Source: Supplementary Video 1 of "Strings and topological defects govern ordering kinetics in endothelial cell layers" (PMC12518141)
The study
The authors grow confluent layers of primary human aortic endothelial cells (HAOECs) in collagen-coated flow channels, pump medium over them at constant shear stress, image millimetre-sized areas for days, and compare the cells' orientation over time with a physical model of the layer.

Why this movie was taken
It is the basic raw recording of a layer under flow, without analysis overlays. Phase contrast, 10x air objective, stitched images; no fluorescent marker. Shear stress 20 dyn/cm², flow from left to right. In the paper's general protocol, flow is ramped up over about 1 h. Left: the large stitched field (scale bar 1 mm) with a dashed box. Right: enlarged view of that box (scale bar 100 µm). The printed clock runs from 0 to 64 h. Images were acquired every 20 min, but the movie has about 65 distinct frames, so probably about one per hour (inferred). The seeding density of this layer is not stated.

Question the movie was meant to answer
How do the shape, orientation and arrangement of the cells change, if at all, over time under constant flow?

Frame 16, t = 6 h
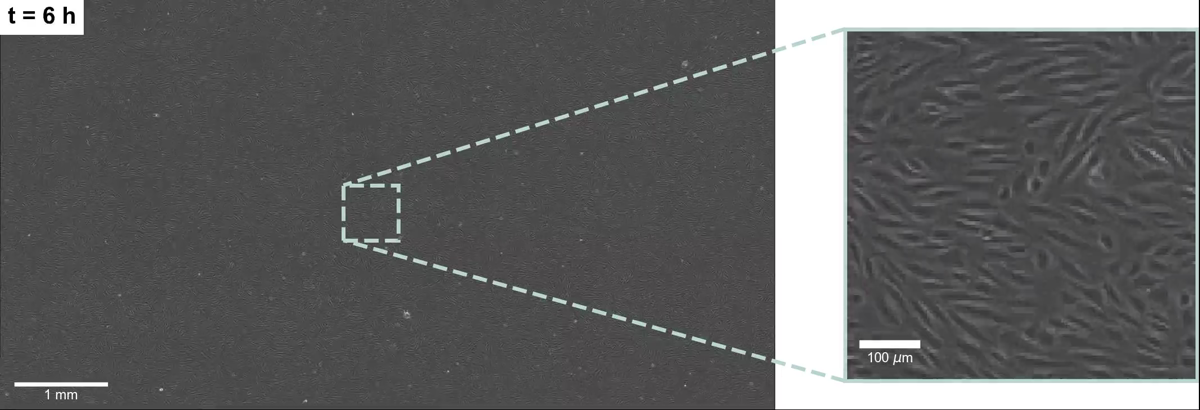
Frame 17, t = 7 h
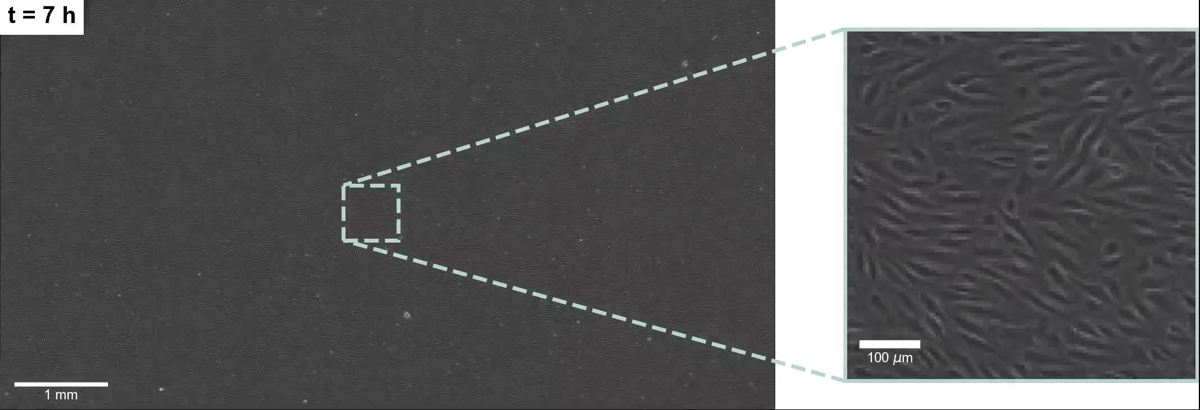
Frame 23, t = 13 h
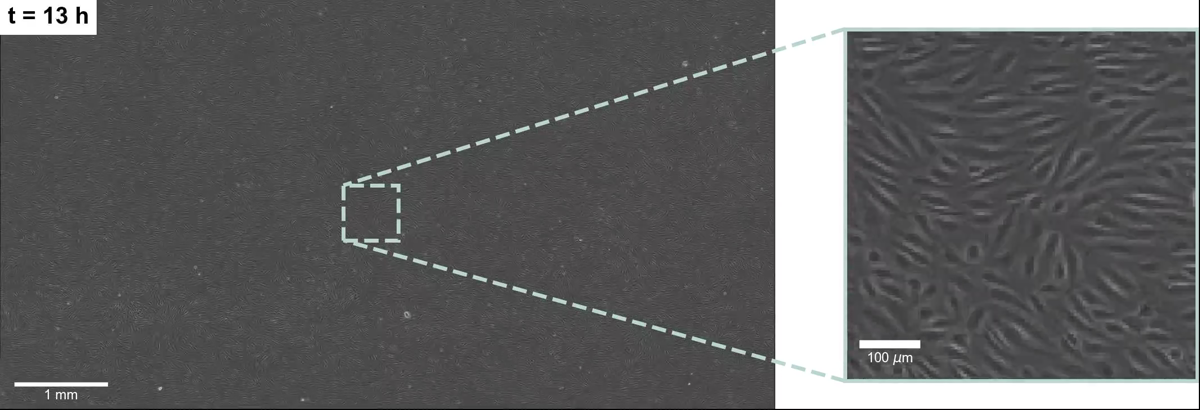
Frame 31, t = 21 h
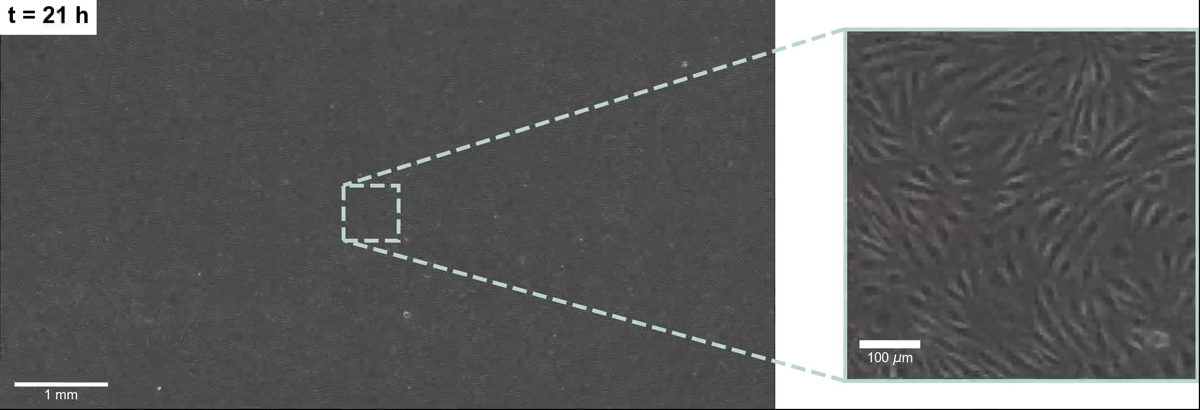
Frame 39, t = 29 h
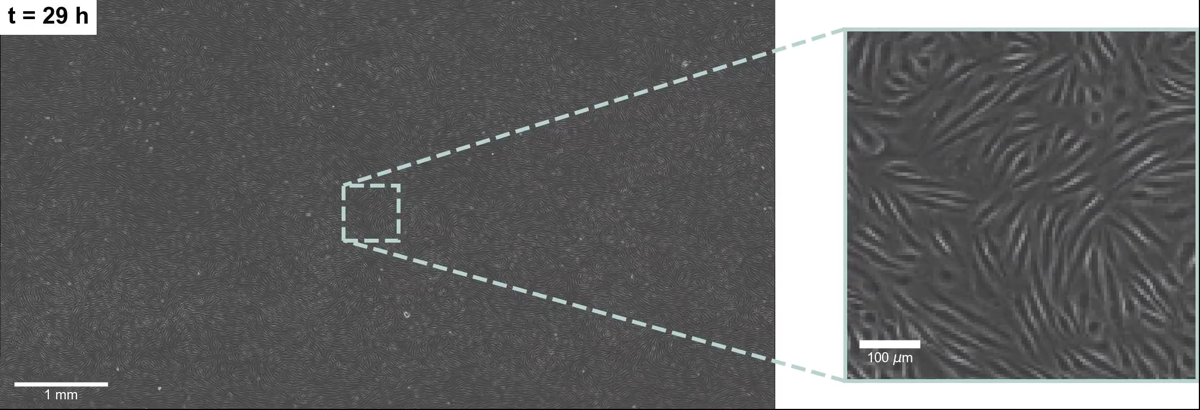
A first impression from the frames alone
Cells shorten before they take a new axis. Frames and earlier measurements: cell bodies are about 3.5 times longer than wide at 10-11 h, fall to about 2.2 by 20 h while their direction is being lost, then lengthen along different axes by 25-29 h. Short, oval cells also mark the revised arch at 45 h and the seam at 45-51 h. A nematic of fixed rods would turn without shortening, so cell shape may be a separate variable that has to relax before reorientation. In umbilical vein layers, a forced switch between orientations also passes through a rounder state, but with gaps (PMC9165505); none are clear here. Softer contrast at 20-21 h may exaggerate the shortening, and migration could bring other cells into the window.

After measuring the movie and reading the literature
Cells lose elongation while the layer disorders
Under steady flow, vessel-lining cells in one small view briefly lost part of their elongation while the layer lost its alignment (38 of 49 overlapping patches), but this is no required step before turning: in a later turn, 18 of 22 turning patches did not lose elongation.

What could not be tested comes first: no second layer with readable cell shape exists among the movies, single cells could not be followed long enough (13 tracks of 8 h or more), and no measurement here addresses cause. Everything below is one view of one layer.

The observation is real. The cells stretch to a median length/width of 3.77 at 9-12 h, fall to 2.56 at 19-22 h and recover to 3.80 by 38-44 h. A measure without segmentation agrees: 4.10, 3.00 and 4.18 at 10, 20 and 30 h. By 18-23 h, 38 of 49 overlapping patches had fallen by more than 10%. The loss begins in the lower upstream part, and oval cells are plain by eye at 14-17 h. Two results weaken its depth: image degradation could produce up to about half of it at 20-21 h, and in windows that kept local order it is small.

The interpretation, that shape has to relax before the axis changes, is not supported as a rule. In the first turn 21 of 24 turning patches fell, but so did 9 of 15 that hardly turned; on a sparser grid the mean changes were alike (x0.74 and x0.75), while the overlapping grid leaned towards a larger fall in turners without reaching significance. A modest link in this first turn is therefore not excluded. Shape fell before the turn in only 13 of 24 turning patches. In the second turn only 4 of 22 turning patches had fallen, and on average they lengthened by 21%. These are patch averages, so brief rounding of individual cells remains possible.

The best reading is that partial loss of elongation accompanies the disordering phase. The paper plots it: mean ellipticity rises from about 0.29 at 9 h to 0.33 at 19 h, then falls to 0.16. There the cells widen slightly and do not shorten, so the strong shortening belongs to this small view or its contrast. One sentence of the text touches on ellipticity and defects. Layers of umbilical vein cells lose elongation and order together when shear is changed (PMC9165505), but with gaps and no recovery.

What is left is modest: shape starts to recover about 6 h before order in this view (interval 4-11 h, within-view bootstrap), though in individual patches it came earlier in only 26 of 49. The paper's curves show the same offset by eye. Labelled cells tracked through both turns would decide it.

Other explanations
1. Shape must relax before the axis changes (as a rule, about 10%; as a partial contributor to the first turn only, about 30%). For: 21 of 24 first-episode turners fell; shape minimum 20-21 h precedes the order minimum at 26 h. In tracks, big turners (>45° in 4 h, 27 overlapping segments) were already short (2.10). Against: 9 of 15 non-turners fell too, lead 13 of 24 (near chance), 18 of 22 second-episode turners did not fall. The track link is confounded, because axis error rises as cells round; the weak turn-rate/shape correlation (-0.15 to -0.37, flat around lag 0) has the same bias.
2. Soft contrast as the whole effect (<10%; as a contributor to depth at 20-21 h about 60%): checks.
3. Different cells drifting in (about 10% as main cause). For: speeds of 8-16 µm/h. Against: the paper's wider cell sample also dips.
4. Slower migration lowers elongation (about 10%). For: matched speed fell 16.4 -> 7.8 µm/h from 9 to 21 h. Against: speed stayed 7-9 µm/h while the ratio recovered to about 4.

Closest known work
Nearest: PMC12518141 (source, opened). Same: elongation dip during the disordering phase, plotted. Left as new: the local test against turning, and the reading that shape starts to recover before order.
PMC9165505 (opened): HUVEC layers after a sharp shear change lose alignment and elongation together, with gaps and no recovery; gradual change gives a long-lasting disordered state with weak anisotropy. Differs: here shear is constant and the layer recovers.
PMC11459176 (abstract only): model of deformable cells with nematic order of cell deformation; no matching time course.
Other searches found nothing on the order of shape and axis change; openly licensed titles and abstracts only.

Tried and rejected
My first claim that turners and non-turners dip equally: it rested on a minimum over time, which noise biases. With a fixed 18-23 h window the overlapping grid leans towards larger falls in turners (interval -0.267 to 0.016), the sparse grid does not, so the claim is narrowed to 'no detectable difference'. Whole-movie autocorrelation alone (window mixing). Lagged turn-rate correlation (no lead, biased by axis error). Single-cell tracking (15-38% linked per hour in sampled frames; 74 tracks >=5 h, 13 >=8 h). Large field of the main movie (about 10 µm/px; cells not resolved).

